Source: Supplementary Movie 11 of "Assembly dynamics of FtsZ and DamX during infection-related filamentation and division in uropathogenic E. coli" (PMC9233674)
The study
The authors infect cultured human bladder epithelial cells with uropathogenic Escherichia coli (strain UTI89), expose them to a flow of human urine, collect the bacteria that are released, and study their shape, growth and division, and the proteins FtsZ and DamX. Cells of about 8 µm or longer are called filaments; shorter ones are called rods.

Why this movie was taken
It is part of the tests of a damX deletion strain. The bacteria are UTI89∆damX carrying plasmid pMP6, which constitutively produces DamX fused to the fluorescent protein mEos3.2. They were collected after a round of infection and placed on an LB agarose pad; the paper's time-lapse imaging was done at 37 °C. The movie is a single greyscale panel that appears to be bright field, with no fluorescence colour shown, so it does not report where DamX is. A clock in minutes is printed at top left, from 0 to 150 min over 31 frames, so about 5 min per frame. Scale bar 20 µm.

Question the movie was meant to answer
How do bacteria of this strain, of different starting lengths, behave over time on rich medium after infection?

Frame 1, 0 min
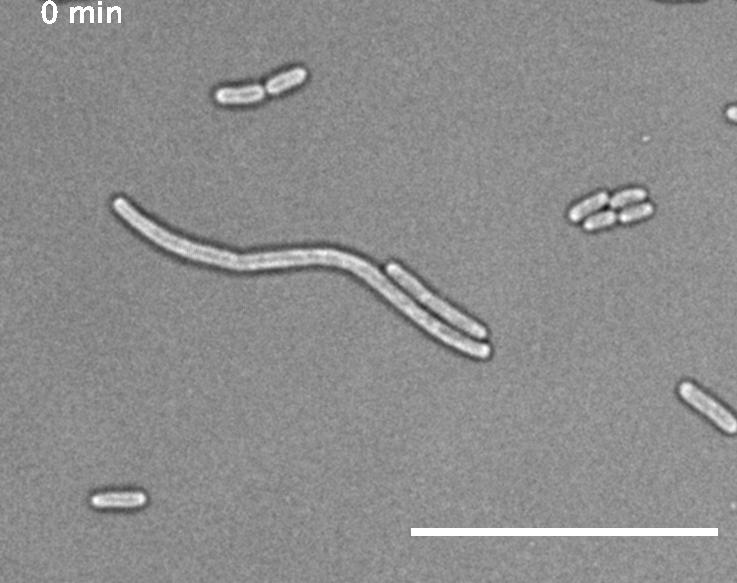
These are uropathogenic *E. coli* released from bladder cells and moved to rich agar, where the question is how cells of different starting length return to growth and division. Normally a rod elongates by inserting peptidoglycan along its side wall, while FtsZ assembles a ring at midcell and recruits the machinery that builds the septum. DamX is an inner-membrane protein whose SPOR domain binds septal peptidoglycan. Earlier work in UTI89 tied raised DamX to infection-related filamentation, in which growth continues but division is blocked [PMC4981707]. Here the chromosomal gene is deleted and a plasmid supplies mEos3.2-DamX constitutively, so this strain tests the fusion in place of native DamX.

The population starts mixed. One filament runs about 27–28 µm, roughly eight rod lengths, at rod-like width and with no obvious constriction, so it has elongated through several missed divisions. Its bend near one-third of its length could be mechanical or an incipient division site; one frame cannot say. The cell alongside, about 7.5 µm, falls just under the filament cutoff and may be narrowing near its middle. The remaining cells are mostly 2.5–4 µm rods; an end-to-end pair and a cluster of four suggest recent divisions. Smooth, intact outlines suggest viability, but growth is still to be shown.

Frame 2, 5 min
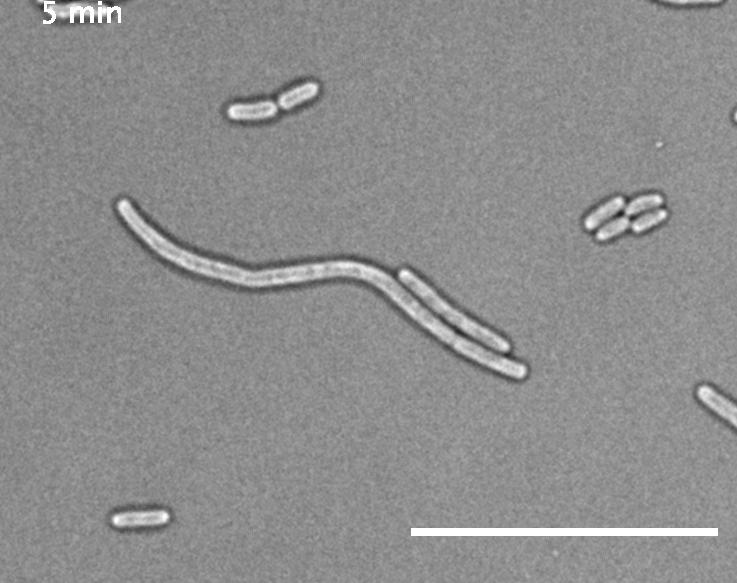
The filament is alive and already elongating: its contour rises by 2–3 µm to about 30 µm in 5 min, close to 10%, and both poles move outward once the drift of the whole field is discounted. Its width stays rod-like, so new wall is going into the cylinder. Growth at many sites along the side wall would explain such a large absolute gain; tip growth is not how *E. coli* elongates. The 7.5 µm neighbour lengthens by a slightly smaller fraction and now sits at the 8 µm filament cutoff. The rods gain too little to separate from measurement error.

No cell has clearly divided. The filament's bend shows no deepening notch, which favours a mechanical origin. A faint narrowing has appeared about 5 µm from the pole lying beside the neighbour, possibly an early septum about a long rod's length from the end. If real, it should deepen in coming frames, indicating that division is restarting.

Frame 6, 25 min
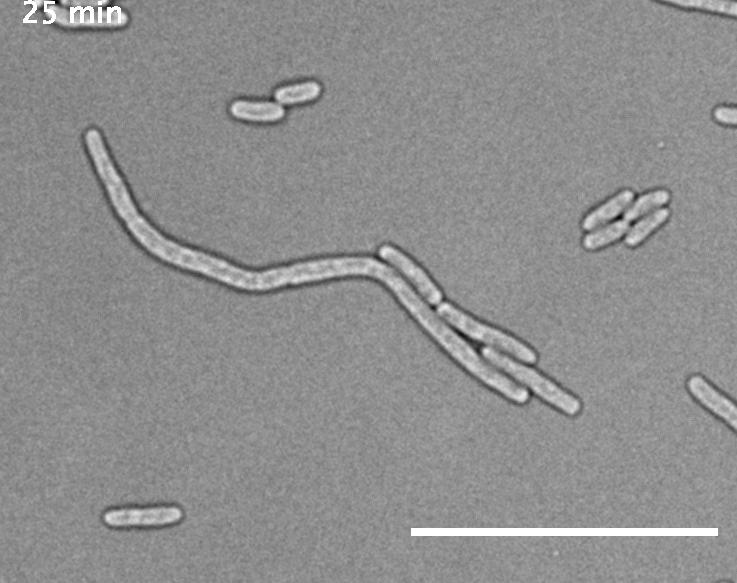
Division has restarted in the filament while growth continues. The narrowing suspected at 5 min was a real septum: by 10 min it is a clear break, releasing a cell of about 5 µm. By 20–25 min the two new poles have slid past each other, so separation is complete and each cell pushes independently. The cut is close to one end, leaving about 36 µm undivided. In other *E. coli* filaments, Min oscillations and nucleoid spacing allow division at several sites, including near poles; that probably explains the position here.

The long neighbour notches by 15 min and splits by 20 min into daughters of roughly 5 and 7 µm. The filament plus its offspring now total about 43 µm, up almost half in 20 min. The isolated rod grows by a similar fraction (3.8 to 5.2 µm) without dividing, so division reflects each cell's size and septal progress, not faster growth. Septation evidently works with plasmid-supplied mEos3.2-DamX, though this does not show that the fusion is required.

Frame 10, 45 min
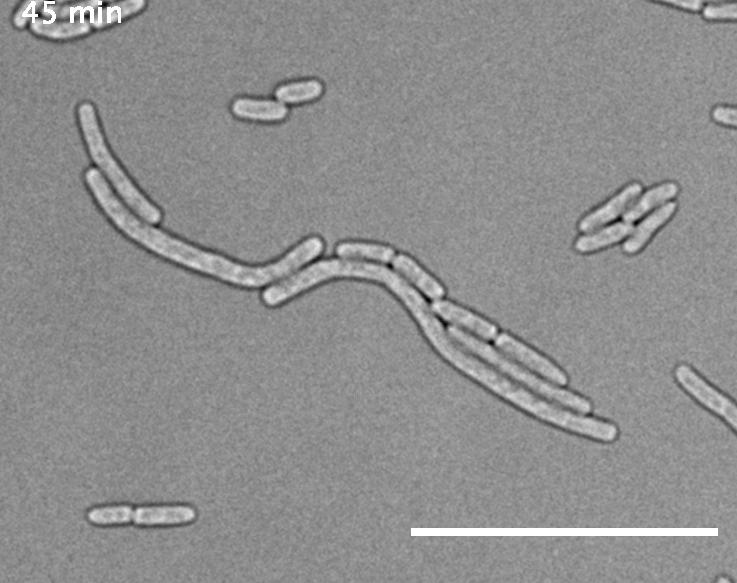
The filament is breaking up by dividing at several places nearly at once while growth continues. At 30 min two complete gaps appear, leaving pieces that by 45 min measure about 9, 18 and 27 µm. Their summed length, about 53 µm from 36, is up nearly half in 20 min, so division does not cost growth. The rough 1:2:3 proportions suggest regularly spaced potential sites, only some of them used so far, probably set by nucleoid spacing and Min patterning.

The inner pieces push end to end, bending the middle one sharply at 40 min; by 45 min their poles have slipped past each other and the bend has relaxed. The earlier bend was therefore probably mechanical too, since the cut fell some 3 µm away.

Both daughters of the long neighbour divide again by 40 min, as does the isolated rod, unequally. The filament's first offspring reaches about 10 µm uncut. The end-to-end pair barely grows, so recovery is uneven even among rods.

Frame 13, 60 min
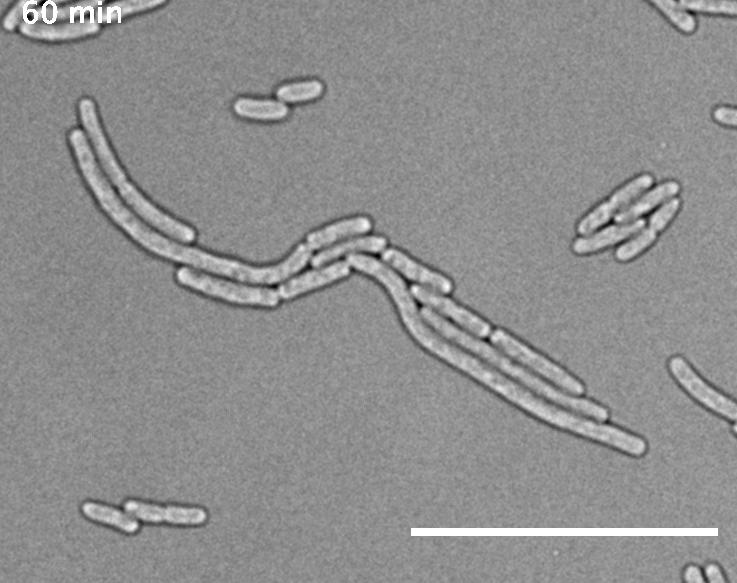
The filament pieces keep shedding rod-length cells, and growth carries on through it. By 55 min the 27 µm piece has been cut at two sites near its inner end, freeing cells that at 60 min measure about 6.6 and 5 µm and leaving about 23 µm. A sharp kink at 50 min preceded one break, probably because the forming septum acted as a hinge. The 18 µm piece notches at 55 min and by 60 min releases a 4.5 µm cell, leaving about 20 µm. Summed lengths rise about a third in 15 min. The offcuts loosely fit one potential site per rod length, but using sites near one end fits the tidy 1:2:3 pattern less well. The first offspring reaches about 14 µm, still uncut.

Two cells in the cluster of four and the isolated rod's larger daughter are constricting near midcell. The end-to-end pair has not grown measurably, so these cells are probably dormant or damaged, since other rods here grow.

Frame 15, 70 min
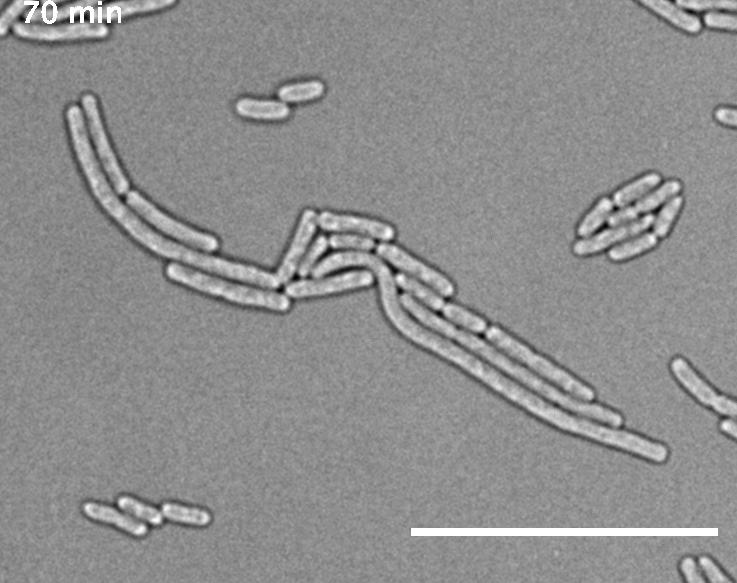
Filament pieces and the rods descended from the long neighbour are dividing on separate schedules while elongation continues. The 20 µm piece grows to a combined 24 µm and sheds a 5 µm cell from its inner end; beside it, a 5 µm granddaughter of the neighbour splits into newborns of about 3 µm. Both folded sharply at 65 min and were parted by 70, which supports the idea that a nearly finished septum acts as a hinge. The 23 µm piece, by contrast, arches smoothly near its inner end and reaches about 28 µm uncut, so this is probably elastic buckling under its neighbours' push.

The outermost piece, about 12 µm, divides near its middle into two similar cells. Another of the neighbour's granddaughters, about 6 µm, also divides, while the filament's first offspring reaches 16 µm without separating. Length alone therefore does not set when a septum completes; local divisome maturation probably matters.

Two constricting cells in the cluster and the isolated rod's larger daughter have divided. The end-to-end pair remains static.

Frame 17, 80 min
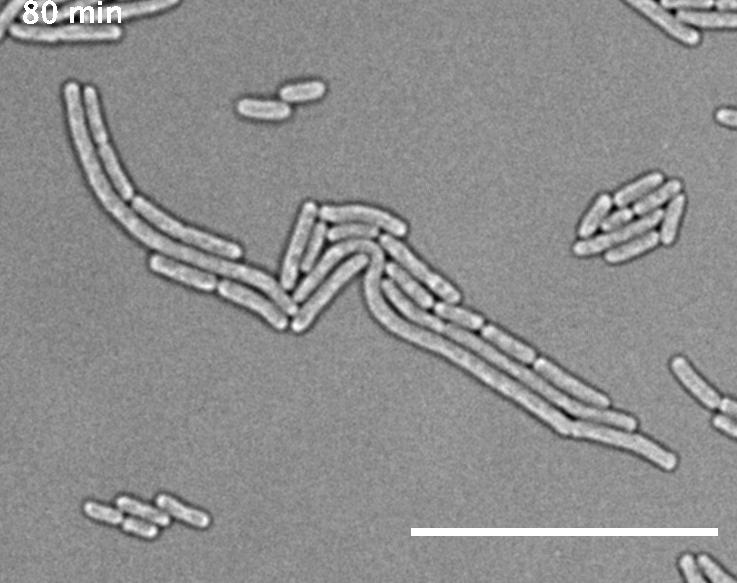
The filament pieces now make septa mainly in their outer parts and in their shorter offspring, while elongation goes on in all of them. The arched piece grows from about 28 to 33 µm and develops a sharp notch some 7 µm from its outer pole, where a septum is at or near completion. Its tight arch near the inner end deepens without breaking, strengthening the case for buckling there rather than a septal hinge. The 19 µm piece reaches about 22 µm uncut, and its inner pole presses against the arched piece's, folding the crowded middle into a zigzag.

Three cells of about 6–9 µm have divided, two shed by the filament and one from the neighbour's lineage; one pair bends at its new junction as the halves part. Another of the neighbour's descendants, about 6–7 µm, is narrowing off-centre. Cells in the cluster and the isolated rod's lineage divide too. The first offspring, nearly 19 µm, has at most a faint narrowing, so division there still lags growth. The end-to-end pair remains static.

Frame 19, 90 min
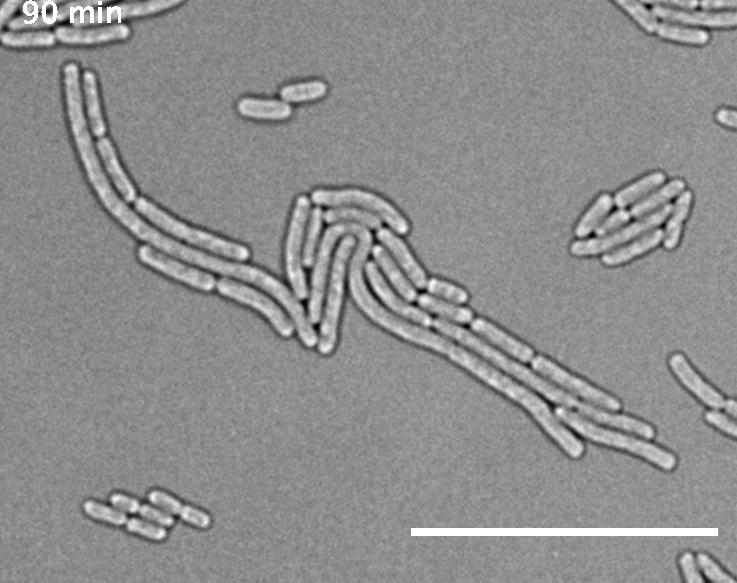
The arched piece and the filament's first offspring both finish divisions near one end, while the 22 µm piece elongates to about 26 µm uncut. The arched piece's notch was a real septum: by 85 min its new pole has swung clear of the 7 µm outer cell, and by 90 min the poles have slipped past each other. The remaining 25 µm grows to about 29 µm, and a faint step some 10 µm from its new pole may be another septum.

The first offspring finally divides, leaving about 6 and 16 µm. Division there was delayed, not lost, despite substantial growth beforehand. The off-centre narrowing also completes, giving unequal daughters of roughly 5 and 3 µm.

Continued elongation tightens the crowded arch into a hairpin that stays unbroken, further supporting buckling over a septal hinge; the wall evidently tolerates strong bending. Two cells in the isolated rod's lineage divide at short length, while the end-to-end pair remains static.

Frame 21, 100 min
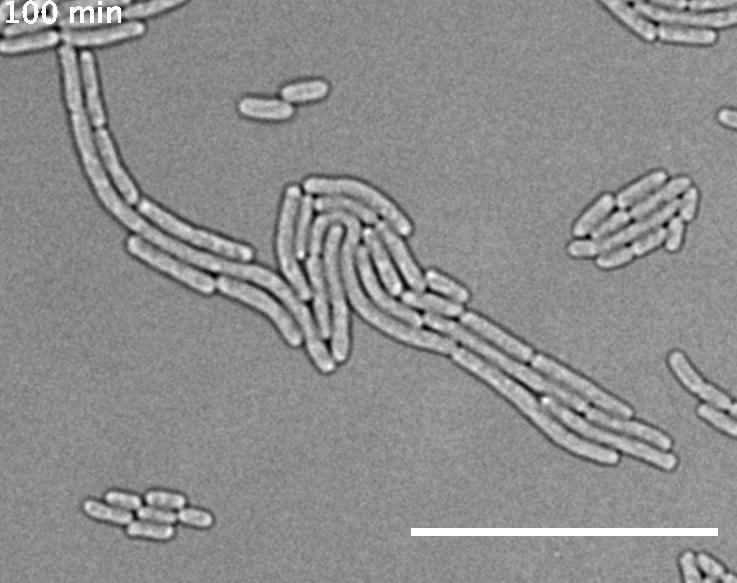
The two longest filament remnants are now cutting off rod-length cells while both keep elongating. The faint step on the arched piece was a real septum: it sharpens by 95 min and is an open junction by 100, freeing an outer cell of about 13 µm. A second break appears in the hairpin's inner limb about 5 µm from its pole, well short of the apex. The apex itself stays unbroken, so the cell divides away from its sharpest bend, which fits buckling.

The 26 µm piece, long uncut, reaches about 29 µm in total and is now notched about 5 µm from its outer end, just as that end meets the neighbouring microcolony. The dense cluster gains several divisions, one apparently leaving a cell of about 2 µm, so septum placement may be imprecise in some cells.

The isolated rod's six descendants elongate and pack side by side without dividing. The end-to-end pair remains essentially static.

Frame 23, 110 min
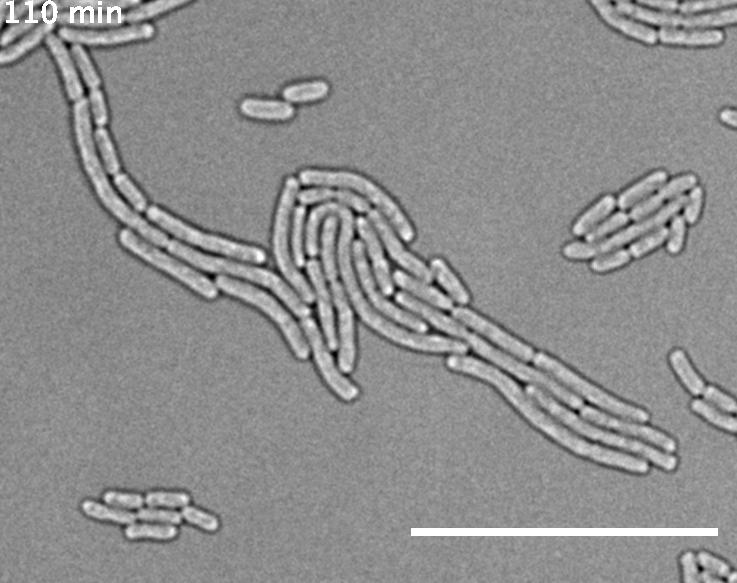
The longest straight remnant breaks at two more sites, so what is left of the filament is approaching rod size while still elongating. This piece, about 25 µm after shedding its outer cell, now has a clear gap near the inner end and a less distinct junction near its middle. The resulting lengths of roughly 11, 10 and 6 µm loosely fit multiples of a 5 µm spacing, so some potential sites probably remain unused. Two offspring alongside, each 5–6 µm, split into cells of about 2.5–3.5 µm.

The 13 µm cell cut from the arched piece reaches about 15 µm. Its inner pole, still end to end at 105 min, has slipped sideways past the hairpin's pole by 110, so separation is complete and compression is partly relieved. The straight cell inside the hairpin appears to divide unequally, while the apex stays intact.

The isolated rod's six descendants grow slightly without clear division; the end-to-end pair remains static.

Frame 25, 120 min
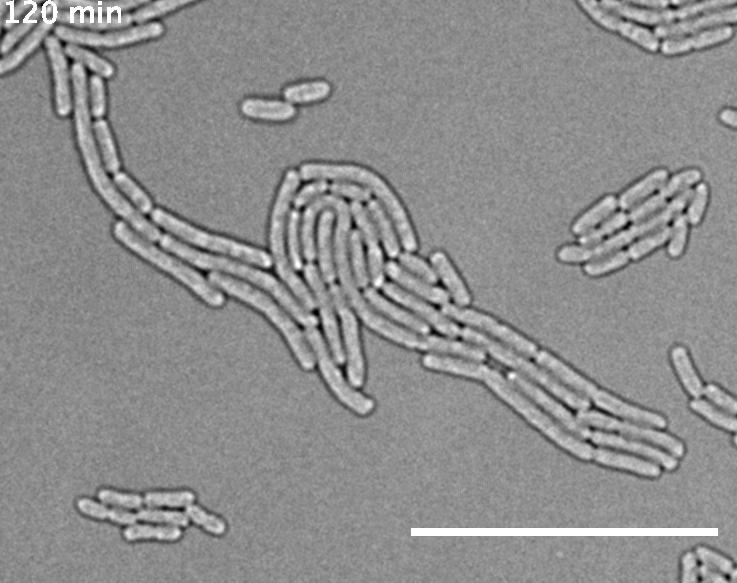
The cell cut from the arched piece divides near both ends while it elongates. It grows from about 15 to 17 µm and gains a break at its outer end and a sharply angled junction at its inner end, giving lengths near 4, 9 and 4 µm. This 1:2:1 pattern suggests regularly spaced sites with the central one not yet used, although septa may also be maturing there unseen. The hairpin sheds a 4 µm cell from its outer limb and keeps its apex intact.

Among the offspring, two rods in the arch divide near midcell, one pair folding at the new junction, and an 8 µm outer cell splits in half. The longest straight remnant shows no new break, but growth of its outer piece drives that cell's outer pole between the cell it had shed and a neighbouring rod, turning the rod aside.

The isolated rod's lineage resumes division: one descendant looks freshly split, another is narrowing at midcell. The end-to-end pair remains static.

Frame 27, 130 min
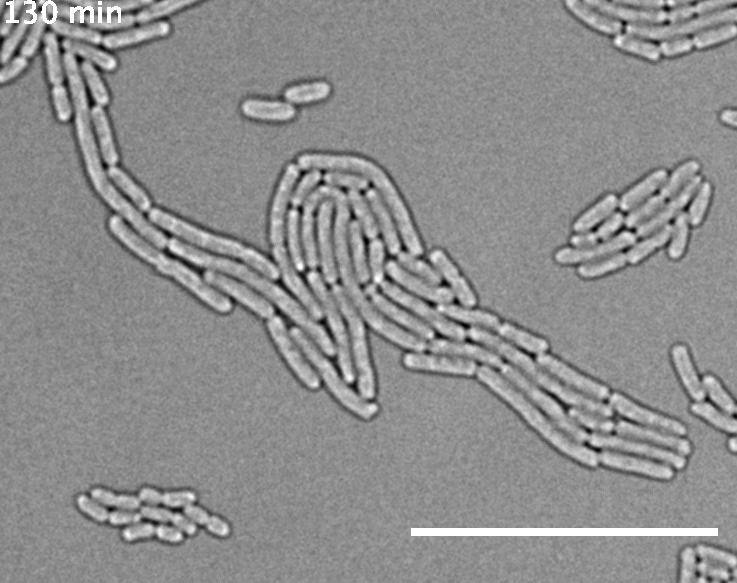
Division now shifts to the filament's medium-length offspring and the isolated rod's lineage, while the longest pieces elongate uncut. Two cells of about 9–10 µm beside the straight remnant split near their middles into cells of roughly 5–6 µm; one pair bends at its junction before the halves separate. Growth also drives the neighbouring outer cell's inner pole sideways past the pole it abutted. The straight remnant's outer piece grows from about 14 to 15 µm and its middle piece from about 12 to 14 µm, and the 9 µm central cell from the earlier 1:2:1 division approaches 10 µm, all without a visible break. Length therefore still does not dictate when a septum closes.

The isolated rod's lineage rises from about seven cells to roughly nine at 125 min and twelve at 130, many only about 2 µm long. This near-synchronous burst probably reflects shared ancestry and similar division timing, and shows effective septation at short length too. The hairpin's apex appears intact; the end-to-end pair remains static.

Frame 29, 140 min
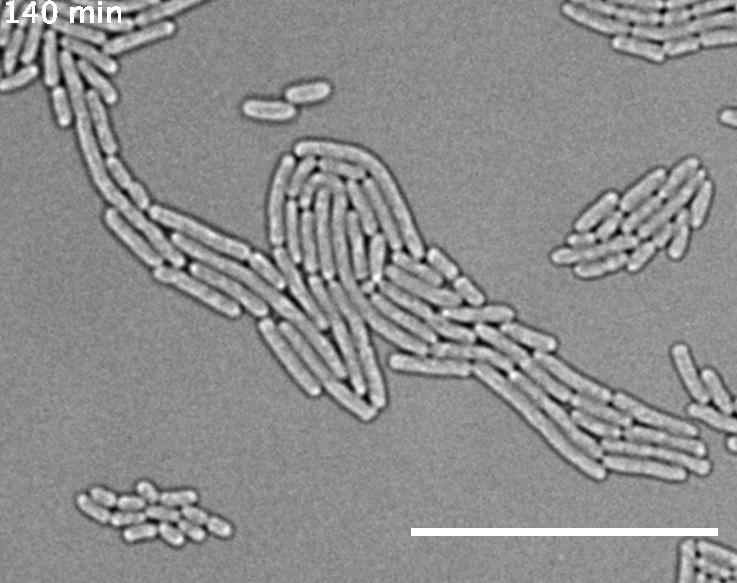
The hairpin divides at its shoulder while several other long pieces keep growing without a visible cut. Its inner limb was still continuous at 130 min; by 135 a sharp constriction has formed there about 2 µm from the crest, and by 140 a clear gap separates a cell of about 4 µm. The crest itself remains in one piece as the hooked end of a cell about 17 µm long. Strong bending nearby therefore does not stop a septum from closing.

Among the shorter offspring, two rods of about 4 µm, one beside the arch and one along the upper chain, split near midcell into cells close to 2 µm. A neighbour of about 9 µm instead divides toward one end, leaving roughly 7 and 3 µm; the longer daughter probably retains an unused site. Meanwhile the 10 µm central cell reaches about 11 µm, and the arch's outermost cell and the straight remnant's outer and middle pieces also elongate uncut.

Elongation pushes the colony's far end outward by over 1 µm, and two recently divided cells near the straight remnant slide past each other at their new poles, confirming separation. The isolated rod's lineage mostly rearranges after its burst, with at most one added division, as expected if its newborn cells must first regrow. The end-to-end pair remains static.

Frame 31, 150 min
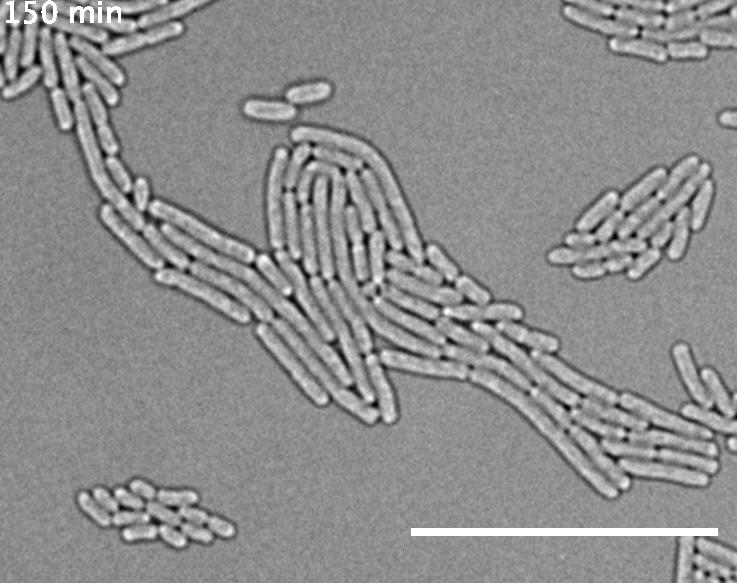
The filament's descendants are still elongating and dividing at 150 min, although several long cells remain. The straight remnant's outer piece, about 17 µm, finally divides: a gap opens about 4 µm from its inner end, and a narrowing about 4–5 µm from its outer end is probably a second septum. This again leaves a long centre between two rod-length ends, as in the arched piece's offspring. At the sharp lower corner of the colony, a cell of roughly 9 µm divides near its middle. Its outer daughter, about 4.5 µm, swings away from the fold, showing that separation is complete. A rod inside the arch also splits, and a cell at the colony's far end divides near midcell. By contrast, the 11 µm central cell reaches about 12 µm, the straight remnant's middle piece about 16 µm and the hooked cell about 18 µm, without a clear cut.

Growth pushes the arch's crest outward by about 1 µm, drives cells past one another at the far end, and turns a short newborn out of the thin chain.

The isolated rod's newborn cells mainly pack into parallel alignment. The end-to-end pair has gained only a few per cent in length, all of it early, so rod length alone did not predict recovery. Overall, filaments of this strain can revert through repeated division, but this movie alone cannot show whether mEos3.2-DamX is needed.

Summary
These *E. coli* elongate by inserting new wall along the cylinder and divide when an FtsZ-directed septum closes; neither molecular process is imaged here. At 0 min the field holds one filament of 27–28 µm, a cell just under the 8 µm cutoff and several rods. The filament grows at once and divides first near one end by 10 min, then at two more sites by 30 min. By 45 min its pieces total over 60 µm, so growth continues through division. From 50 to 120 min the pieces shed mainly rod-length cells, often from their ends. Confined growth folds one piece into a hairpin by 90 min, which is cut near its apex by 140 min. The near-cutoff cell becomes four by 40 min. The isolated rod divides by 40 min and leaves about twelve short cells by 130 min, and the cluster of four also multiplies. The adjacent pair of rods lengthens by less than 10%, early on, and never divides. At 150 min the filament's progeny mix rods with several cells of roughly 9–18 µm.

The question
The movie answers this partly. In this field, a filament of the complemented strain resumes growth and reverts toward rods by repeated division at several sites, without first stopping elongation (0, 10, 30, 45, 90 and 120 min). Reversion is incomplete at 150 min. The near-cutoff cell and most rods grow and divide too, but two rods do not recover (0, 45 and 150 min), so rod length does not guarantee regrowth. Only one clear filament was followed from the start. Division is compatible with plasmid-supplied mEos3.2-DamX, but it does not require it: in Supplementary Movie 9, UTI89∆damX without a stated plasmid also divides, keeps some long cells to 120 min and contains a rod that does not grow. In Supplementary Movie 6, a longer wild-type filament also cuts within minutes, and most progeny that can be resolved are rod-length by about 2 h. Conditions may differ and each case is one field, so whether the fusion is fully functional stays open.

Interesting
1. Longer cells may recover faster. By 45 min the filament lineage and near-cutoff cell had grown about 2.3-fold, against roughly 1.9-fold for the isolated rod and 1.7-fold for the cluster. Earlier fractions looked more alike, so confidence is low to moderate. Longer cells may have a shorter lag. Test by measuring growth rates of many single cells against starting length.

2. Division size differs between lineages. The isolated rod's progeny end near 2–3 µm, shorter than their founder, while some filament progeny reach 16–18 µm uncut. The difference is clear here, its cause unknown. Inherited divisome state is one guess; another is plasmid-driven DamX level, since DamX overproduction alone causes filamentation in UTI89 [PMC4981707]. Test by tracking mEos3.2 intensity, FtsZ and division length by lineage.

3. Pieces of the filament tend to lose rod-length ends and keep a long centre: one cell divides about 4:9:4 µm by 120 min and another probably repeats this by 150 min. End sites may mature first, or central septa may be slow (moderate confidence in the pattern, low in the cause). The hairpin's crest was never cut, but a septum closed about 2 µm from it, so curvature is not an obvious barrier. Test by imaging FtsZ and nucleoids in filaments grown in straight and curved microchannels.

